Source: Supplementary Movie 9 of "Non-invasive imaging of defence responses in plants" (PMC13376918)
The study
The authors engineer plants that make their own light through the fungal bioluminescence pathway, with only the luciferase gene under a hormone-responsive promoter, and use ordinary cameras to follow jasmonic and salicylic acid signalling during development, wounding, and pathogen or pest attack.

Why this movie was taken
It belongs to a set comparing jasmonate-reporter, salicylate-reporter and constitutively glowing plants after whitefly infestation, needle wounding, or wounding with needles dipped in whitefly extract. Here, a leaf of a 4-week-old Nicotiana benthamiana plant carrying the jasmonate reporter (pORCA3-nnLuz) is filmed after infestation with greenhouse whiteflies, Trialeurodes vaporariorum (100 insects per plant, kept under a glass tank). Single panel. Colours show luminescence intensity, from black/blue (low) through red and orange to white (high); the bar runs 0 to 1008, units not stated. Light also depends on the tissue's metabolic activity. One 30 s exposure was taken every 30 min for about 7 days; the printed clock runs from 0 to 165 hours. No length scale given.

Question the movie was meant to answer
Does luminescence from the jasmonate reporter change during whitefly infestation, and if so, when and where?

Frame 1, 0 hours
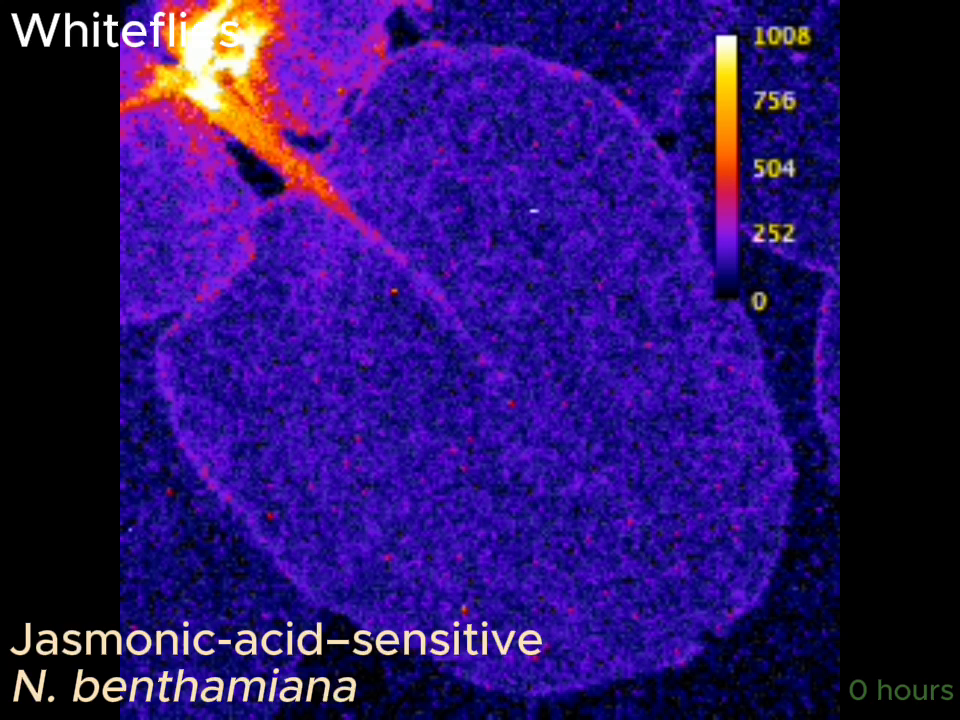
The plant reports jasmonate signalling through light that its own cells make. The fungal pathway builds its luciferin from caffeic acid, a normal plant metabolite, and the luciferase that oxidises it is driven by the jasmonate-responsive ORCA3 promoter. In general, wounding triggers jasmonate synthesis, jasmonoyl-isoleucine causes JAZ repressors to be degraded, and defence genes switch on. Whiteflies challenge this system quietly: they thread their stylets mostly between cells to reach the phloem. A related whitefly, Bemisia tabaci, raises salicylate in tobacco (PMC4575101) and can hold jasmonate responses down in other plants (PMC3808378); greenhouse whiteflies may differ. The experiment asks whether the leaf registers them through jasmonate at all.

At the start, the mature blade is in a low, nearly uniform state, at about an eighth of the scale, with no coherent patch inside it that would mark a local feeding response. Its margin glows slightly more, most of all at a small notch near the tip. The shoot apex exceeds the top of the scale, so changes in its core cannot yet be read, and the signal falls along the petiole into the basal midrib; the younger blades near the apex are intermediate. The constitutively glowing plant under whiteflies starts with the same gradient, so it probably reflects luciferin supply, metabolism or thicker, overlapping tissue more than ORCA3 activity. Isolated bright pixels are probably detector noise rather than feeding sites. No insects can be identified, and this frame already follows infestation, so it is not a true uninfested baseline.

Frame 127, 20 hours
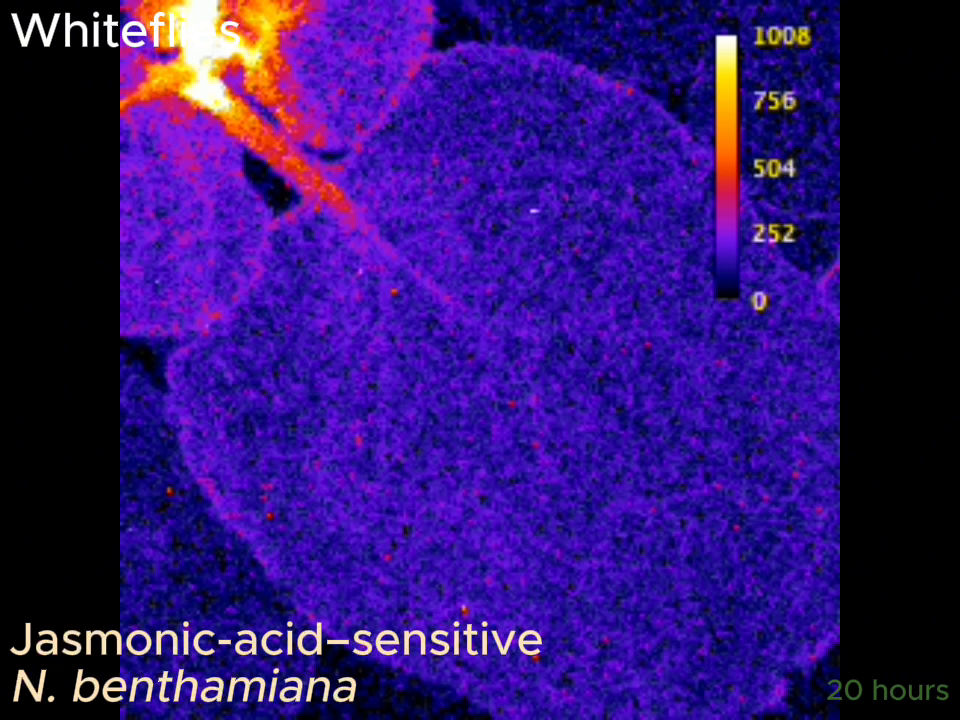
Over the first 20 hours the leaf moves and expands without mounting a visible jasmonate burst. The blade stays in the bottom fifth of the scale. One side of the midrib brightens by about 15% while the other stays flat, and no patch, vein-centred flare or spreading wave appears. The constitutively glowing plant under whiteflies brightens at least as much by about 15 hours, so this gentle rise probably reflects metabolism or luciferin supply and not jasmonate.

The distal margin draws inward until about 8 hours, then swings outward and leaves view by about 18 hours, while one side margin advances steadily. Growth cannot reverse, so a change in leaf angle is adding to cell expansion. Light per area holds or rises as the blade spreads, so luciferase and luciferin probably keep pace with growth. Several bright specks stay fixed while the tissue moves beneath them, confirming that these are detector artefacts, not feeding punctures.

On the same display scale, needle wounds light local foci in another jasmonate-reporter leaf by about 16 hours, so a response of that strength would have shown here. Stylet feeding may be too gentle to trigger jasmonate, the insects may be suppressing it, or few may yet have settled on this leaf.

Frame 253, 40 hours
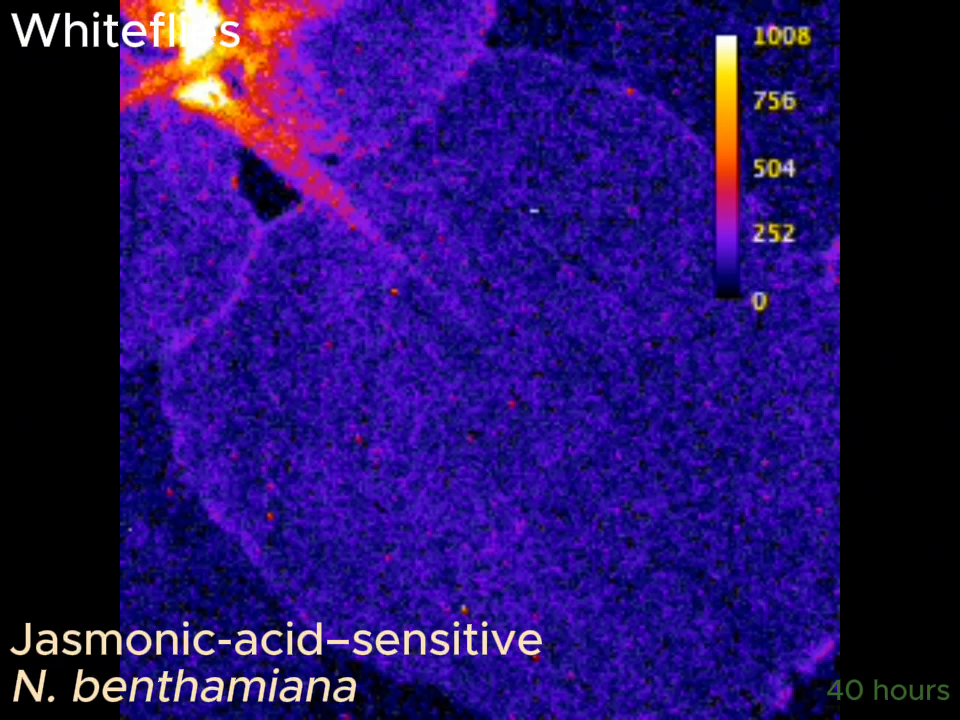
The leaf still mounts no visible jasmonate response by 40 hours, but the shoot shows a first shared dip and partial recovery. The petiole loses nearly a quarter of its light by about 29 hours and regains a little by about 40; the younger blade beside it dips and recovers in the same way. The mature blade holds near its raised level to about 36 hours, then begins to dim. The constitutively glowing plant under whiteflies also dips near 26 hours and recovers by about 37, so a daily change in metabolism or luciferin supply is likelier than one in jasmonate. The apex core stays above the scale, which could hide a change there.

No focus of light forms inside the blade. In a salicylate-reporter plant under whiteflies, compact foci are bright by 16 to 20 hours and persist, so this display can show focal responses when they occur.

The distal margin draws back into view from about 25 hours, reaches its most inward position near 32 hours, about a day after the last one, then passes out again by about 42. The blade is probably rising and lowering in a daily movement on top of slower expansion; the constitutive plant's leaf moves in similar phase. The younger blades also dim overall toward the mature leaf's level, which fits cells leaving a high-output juvenile state as they expand.

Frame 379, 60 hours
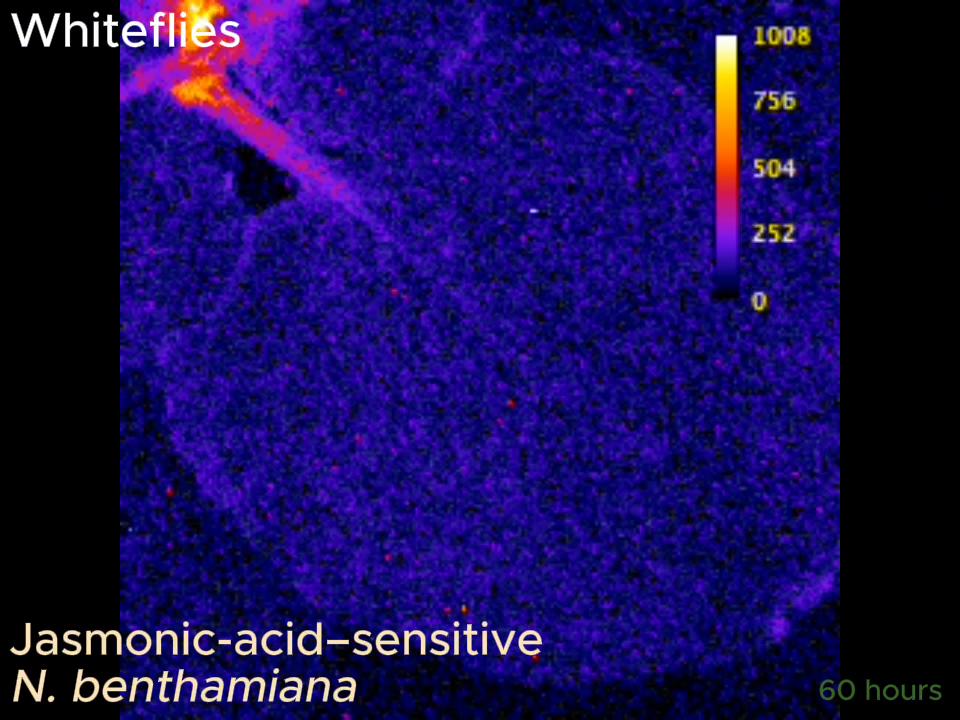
The whole shoot loses light and then begins to recover, with no jasmonate burst. From about 43 hours the apex falls from above the scale to an upper-middle level, and the petiole, midrib, younger blades and mature blade all dim. The blades bottom out near 52 hours and the apex near 57. By the end of the interval the petiole, apex and younger blade beside them have regained roughly 15 to 20% from their lowest points, while the mature blade regains only a few percent.

Organs of different ages decline together, so the cause is probably shared. Over the same hours the constitutively glowing plant under whiteflies loses light to nearly the same degree, and so does a needle-wounded jasmonate-reporter plant. The drop therefore needs neither whiteflies nor a change in ORCA3 activity; lower luciferin supply or metabolism is likelier. It also adds to any maturation of the younger blades, since the apex dims as well.

The distal margin returns to view at about 52 hours and is most inward near 58, again about a day after its previous return, which strengthens the case for a daily leaf movement. Still no focus of light marks feeding inside the blade.

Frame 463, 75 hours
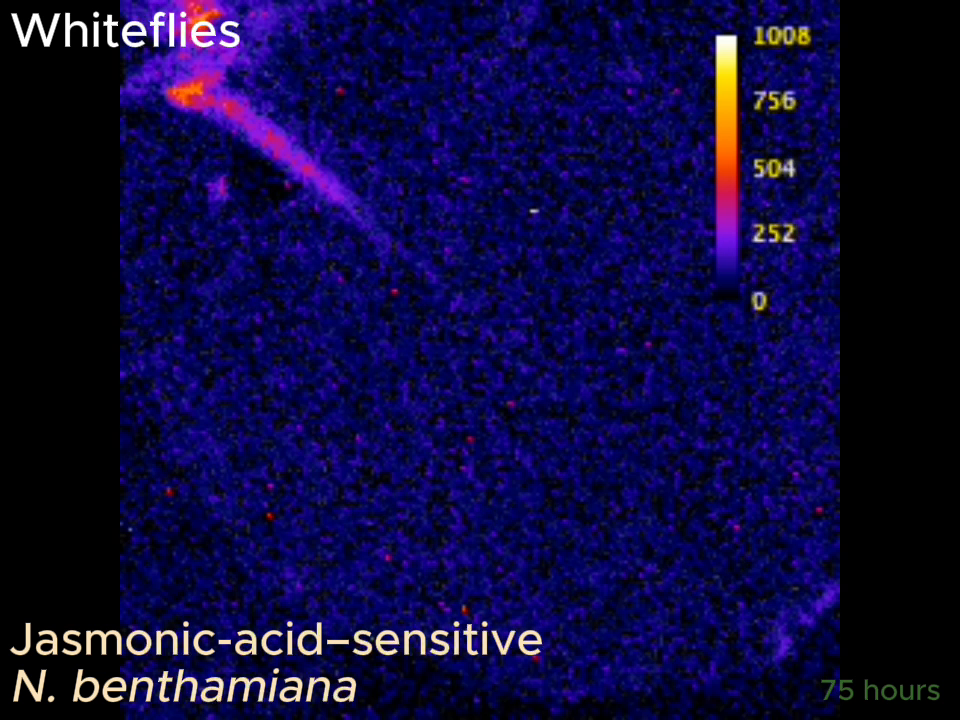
The shoot completes its recovery and then loses light again, with no jasmonate burst in the blade. The blade has already levelled off by about 63 hours; the petiole, basal midrib and apex keep brightening to about 67, when the midrib glow reaches farther into the blade. All organs then fade, the blade and petiole fastest near 72 hours, and by the end the blade's margin can hardly be told from background.

This second large drop comes about a day after the first, so a daily rhythm in metabolism or luciferin supply probably sits on top of a longer decline. The constitutively glowing plant under whiteflies and the needle-wounded jasmonate-reporter plant recover and fall at nearly the same times, which argues against a jasmonate-specific cause. The petiole and midrib stand out longer, perhaps because vascular tissue is thicker or richer in precursor.

Two small patches stand out as their surroundings dim: one at the tissue edge beside the petiole, and the notch in the distal margin that was slightly brighter from the start and moves with the leaf. The first brightens only slightly and the second does not, so thick or folded edges, small organs or old damage are likelier than new jasmonate induction.

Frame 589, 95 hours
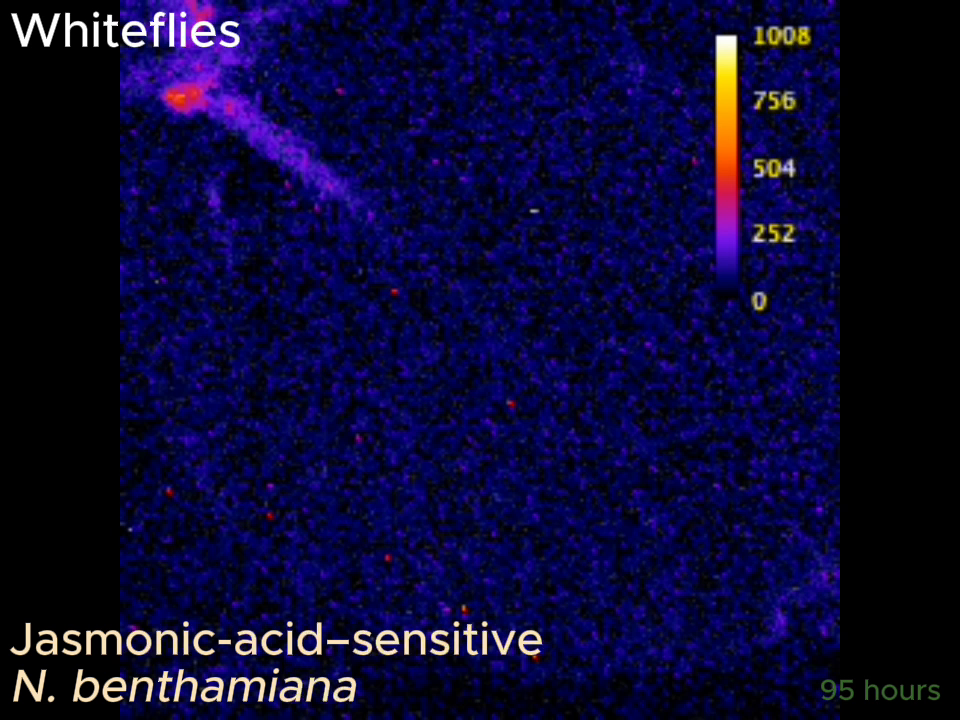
The shoot keeps losing light on a roughly daily schedule, and the leaf still mounts no jasmonate burst. The apex and mature blade hold level to about 90 hours and the younger blade recovers slightly, while the petiole starts to fade from about 85. All then drop, the blade fastest near 96 hours. By then the midrib glow has retreated toward the leaf base and the apex junction has slipped to just under mid-scale. This third drop comes about a day after the second and also appears in the constitutively glowing plant under whiteflies, so a shared rhythm in metabolism or luciferin supply on top of a longer decline remains the best explanation. With so little light left in the blade, a weak response could go undetected.

The small patch beside the petiole weakens and becomes a faint streak, and the notch in the distal margin also dims slowly, so folds, margins or small organs look likelier than sustained local induction.

The distal margin draws inward to about 84 hours, then eases outward without leaving view. Daily leaf movement probably continues with a smaller excursion, or the leaf now rests at another angle; its rapid early spread does not resume.

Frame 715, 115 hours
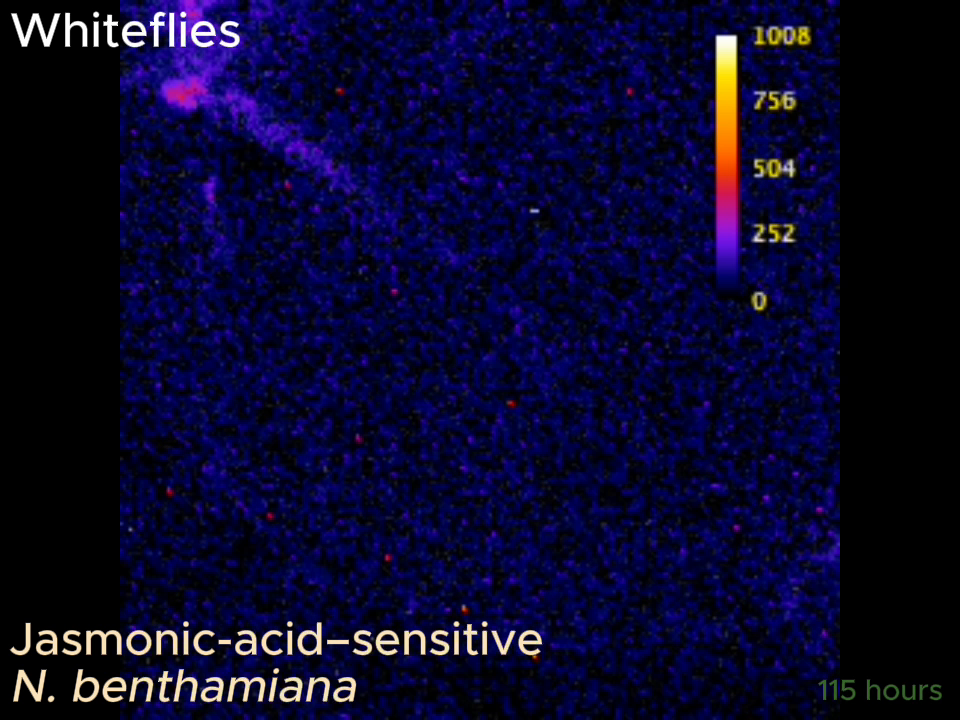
The shoot continues to lose light in daily steps, and the leaf still shows no sign of jasmonate induction. The apex junction falls from just under mid-scale to about 30% of the scale by 108 hours, rebounds slightly to about a third near 114 hours, then dips again. The petiole is also fainter at the end. The rebound is shallow, but it comes about a day after the previous plateau, and the constitutively glowing plant under whiteflies peaks at the same hour. That supports a shared daily rhythm in metabolism or luciferin supply on top of the continuing decline, and gives no reason to invoke jasmonate.

The blade is now near background, so the absence of a feeding focus is weak evidence that no response occurs. The faint streak beside the petiole persists in nearly the same place without spreading, which favours a fold, margin or small organ over an advancing local response.

Two dim patches at the distal margin, one at the notch, draw slightly inward by about 105 hours, then move outward and fade. The leaf probably still moves daily, with a small excursion.

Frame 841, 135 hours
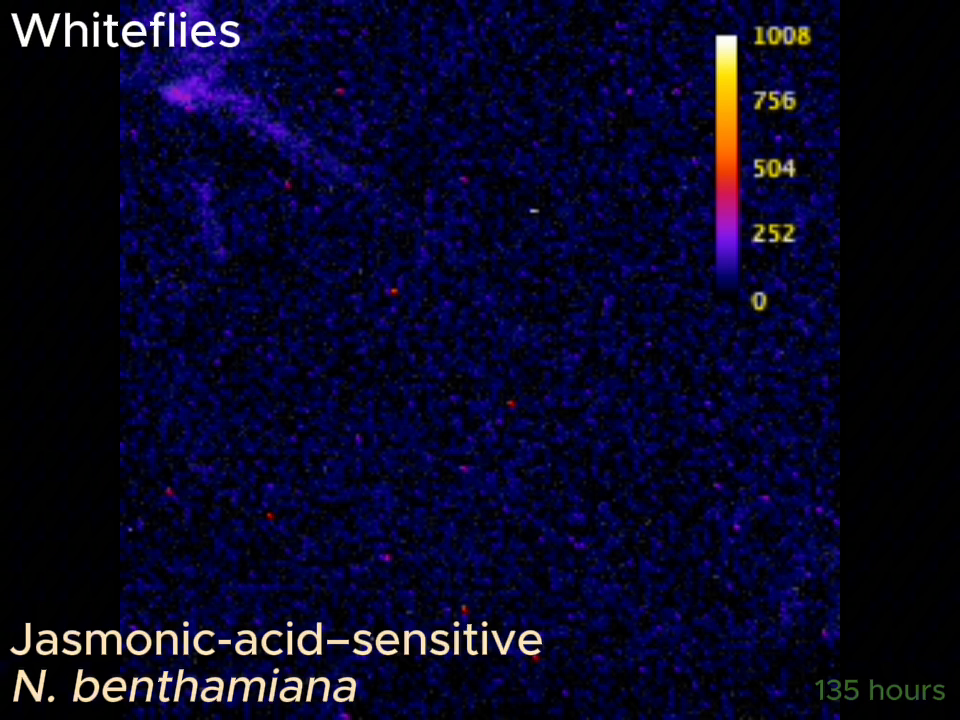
The shoot keeps running down, and the leaf shows no detectable jasmonate induction. The apex junction slips from about a third to a quarter of the scale, losing light gradually and dropping a little faster toward the end. The petiole thins and fades with it. A small plateau near 137 to 140 hours in the blade fits the daily rhythm, and the constitutively glowing plant under whiteflies has one at the same time, but here it is barely above noise. Falling luciferin supply or metabolism probably still dominates.

The streak beside the petiole changes shape: its brightest part fades about as much as the apex does, but from about 130 hours its lower part becomes more visible, so it looks longer and tilted. An organ edge turning or growing into view probably explains this better than spreading induction, because it stays narrow and dim, though weak local signalling remains possible.

The blade and its distal margin are now almost lost in background, so a small feeding response there would go unseen.

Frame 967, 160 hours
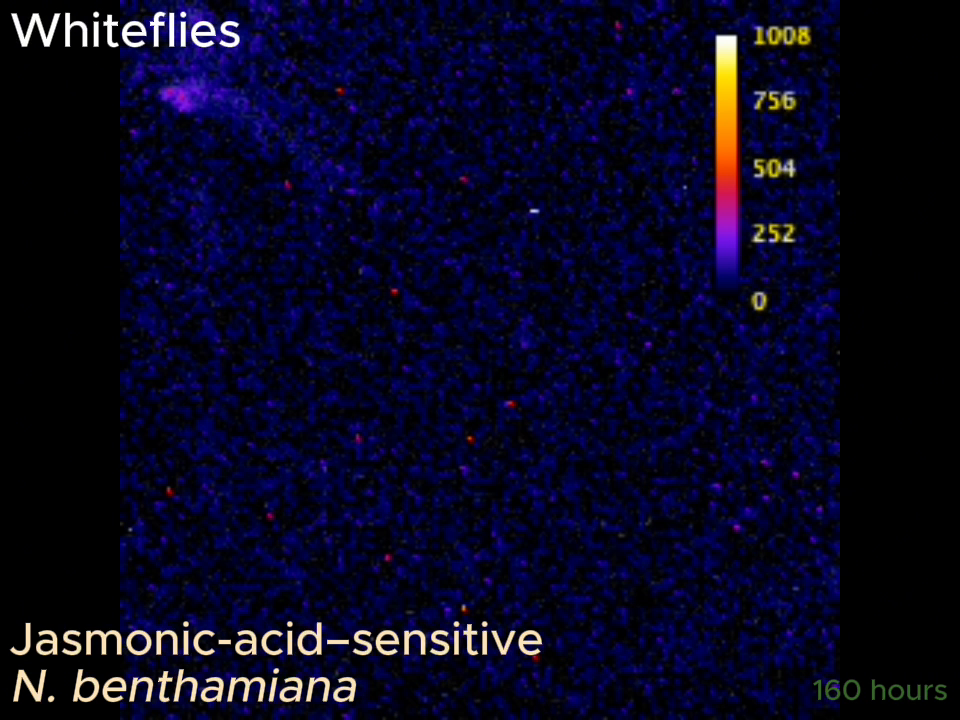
The shoot settles near the bottom of its light output, and no jasmonate induction appears as the week of infestation nears its end. The apex junction slips from just under a quarter to about a fifth of the scale by 150 hours and then holds, while the petiole keeps fading and is barely above background by 160 hours. The apex probably keeps the strongest luciferin supply or metabolism, or simply has more overlapping tissue, so its light outlasts that of the older organs. No clear daily rebound can be seen at this light level, so this interval adds nothing to the case for a rhythm.

The streak beside the petiole fades from about 145 hours and is then nearly lost. Its lengthening near 135 to 140 hours was therefore temporary, which further weakens the idea of sustained local signalling.

The loss of light does not by itself indicate whitefly suppression of jasmonate: the constitutively glowing plant under whiteflies and a needle-wounded jasmonate-reporter plant have also lost nearly nine tenths of their starting light. A shared fall in luciferin supply or metabolism explains it more simply. With the blade at background, a weak feeding response there would still be missed.

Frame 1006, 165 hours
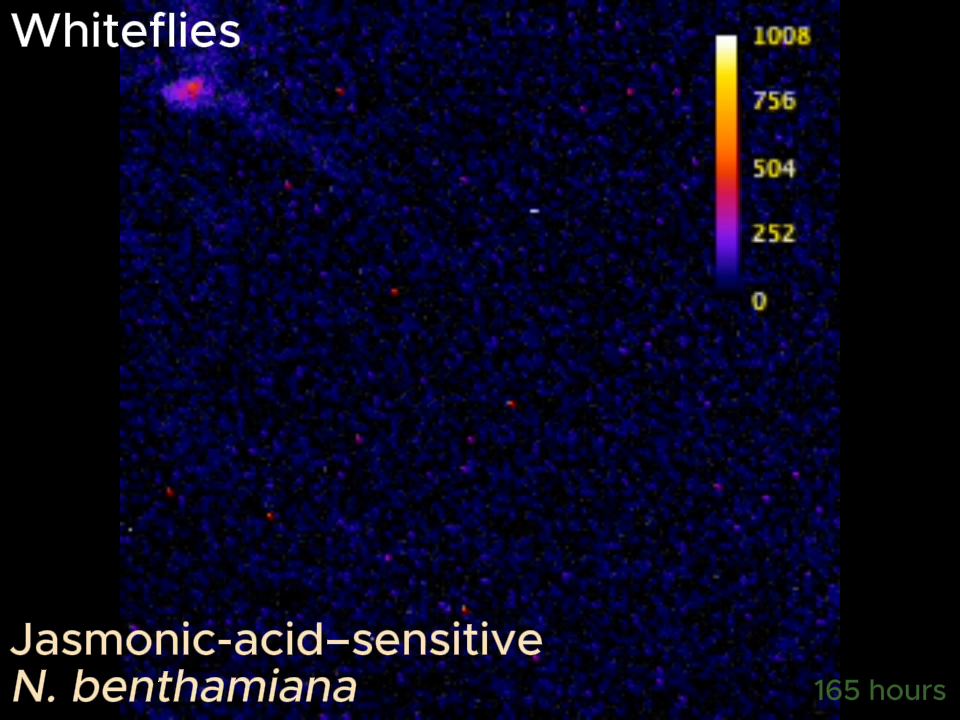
A small part of the apex brightens sharply at the end of the week, while the mature leaf still shows no jasmonate induction. From about 161 hours a compact site on the petiole side of the old apex core roughly doubles its light within six hours, its brightest point reaching about 40% of the scale. The old core beside it hardly changes, and the petiole stays a faint trace. The streak beside the petiole is barely above background.

Because the gain is confined to one new site and the rest of the shoot does not recover with it, a general rebound in metabolism or the daily rhythm is an incomplete explanation. A young bud or leaf base turning into view, or an organ with its own supply of luciferin, could produce it; so could local jasmonate signalling at a feeding or contact site. This is the clearest new focus of the movie, but it begins too late to show whether it lasts.

Over the week, this plant shows declining reporter light and no detectable burst in the blade. The constitutively glowing plant under whiteflies declines about as far, so the loss cannot be credited to falling jasmonate signalling. Whether whiteflies contribute at all needs unwounded, uninfested plants.

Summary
The plant makes luciferin from caffeic acid, and jasmonate-responsive ORCA3 drives the luciferase, so light depends on hormone signalling as well as substrate supply and metabolism. At 0 hours the apex exceeds the scale, the petiole and basal midrib are intermediate, and the mature blade lies at about an eighth of the scale. Through about 36 hours the blade holds or rises by up to 15% while expanding and moving, and the petiole and younger blades dip and partly recover. From about 43 hours the whole shoot dims to a low point at 52 to 57 hours, recovers partly by 63 to 67, then drops again near 72 and 96 hours, with a weak rebound near 114. The apex junction is just under mid-scale at 95 hours and about a fifth by 150. From about 161 hours one compact site beside its old core doubles in light. A constitutively glowing plant under whiteflies and a needle-wounded jasmonate-reporter plant fall by nearly the same amount, in nearly the same daily steps, so shared loss of luciferin supply or metabolism is the simplest cause.

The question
Partly. Luminescence does change, but mainly as a decline, and the decline is not specific to the jasmonate reporter. The blade interior shows no feeding focus, vein-centred flare or spreading wave while it is bright enough to judge, to about 70 hours; on the same scale, needle wounds light foci in a jasmonate-reporter leaf by 16 hours, and compact foci appear in a salicylate-reporter plant under whiteflies by 16 to 20 hours. So whitefly infestation gave no jasmonate response of wound strength in this blade. The small bright spots at the distal notch and beside the petiole persist without clear induction. The one clear new focus is at the apex from about 161 hours, and its cause is unknown. After about 95 hours a weak blade response could be missed. The comparison rests on one plant per condition, there is no pre-infestation baseline, and no unwounded, uninfested plant was available.

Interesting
1. The shoot dims in steps near 48, 72 and 96 hours, with partial recoveries about a day apart. The constitutive plants, with or without whiteflies, follow a similar daily pattern, so the rhythm probably lies in metabolism or luciferin supply and not in jasmonate. Confidence is high for the shared rhythm and moderate for its cause. Test: repeat under constant light and constant dark, with and without added luciferin.

2. The distal margin of the leaf is most inward near 8, 32, 58, 84 and 106 hours, with smaller excursions later. This suggests daily leaf movement that weakens with age, low energy supply or confinement. Confidence is high for the movement and low for the cause of weakening. Test: track leaf angle from the side in infested and uninfested plants, and check whether angle alone changes measured light.

3. A compact site at the apex doubles its light in the last six hours while its neighbour and the petiole do not. It could be a bud coming into view or a late local jasmonate response. Confidence is high for the event and low for the cause. Test: continue imaging, photograph the apex in room light for insects and new organs, and measure luciferase transcripts and jasmonates there.

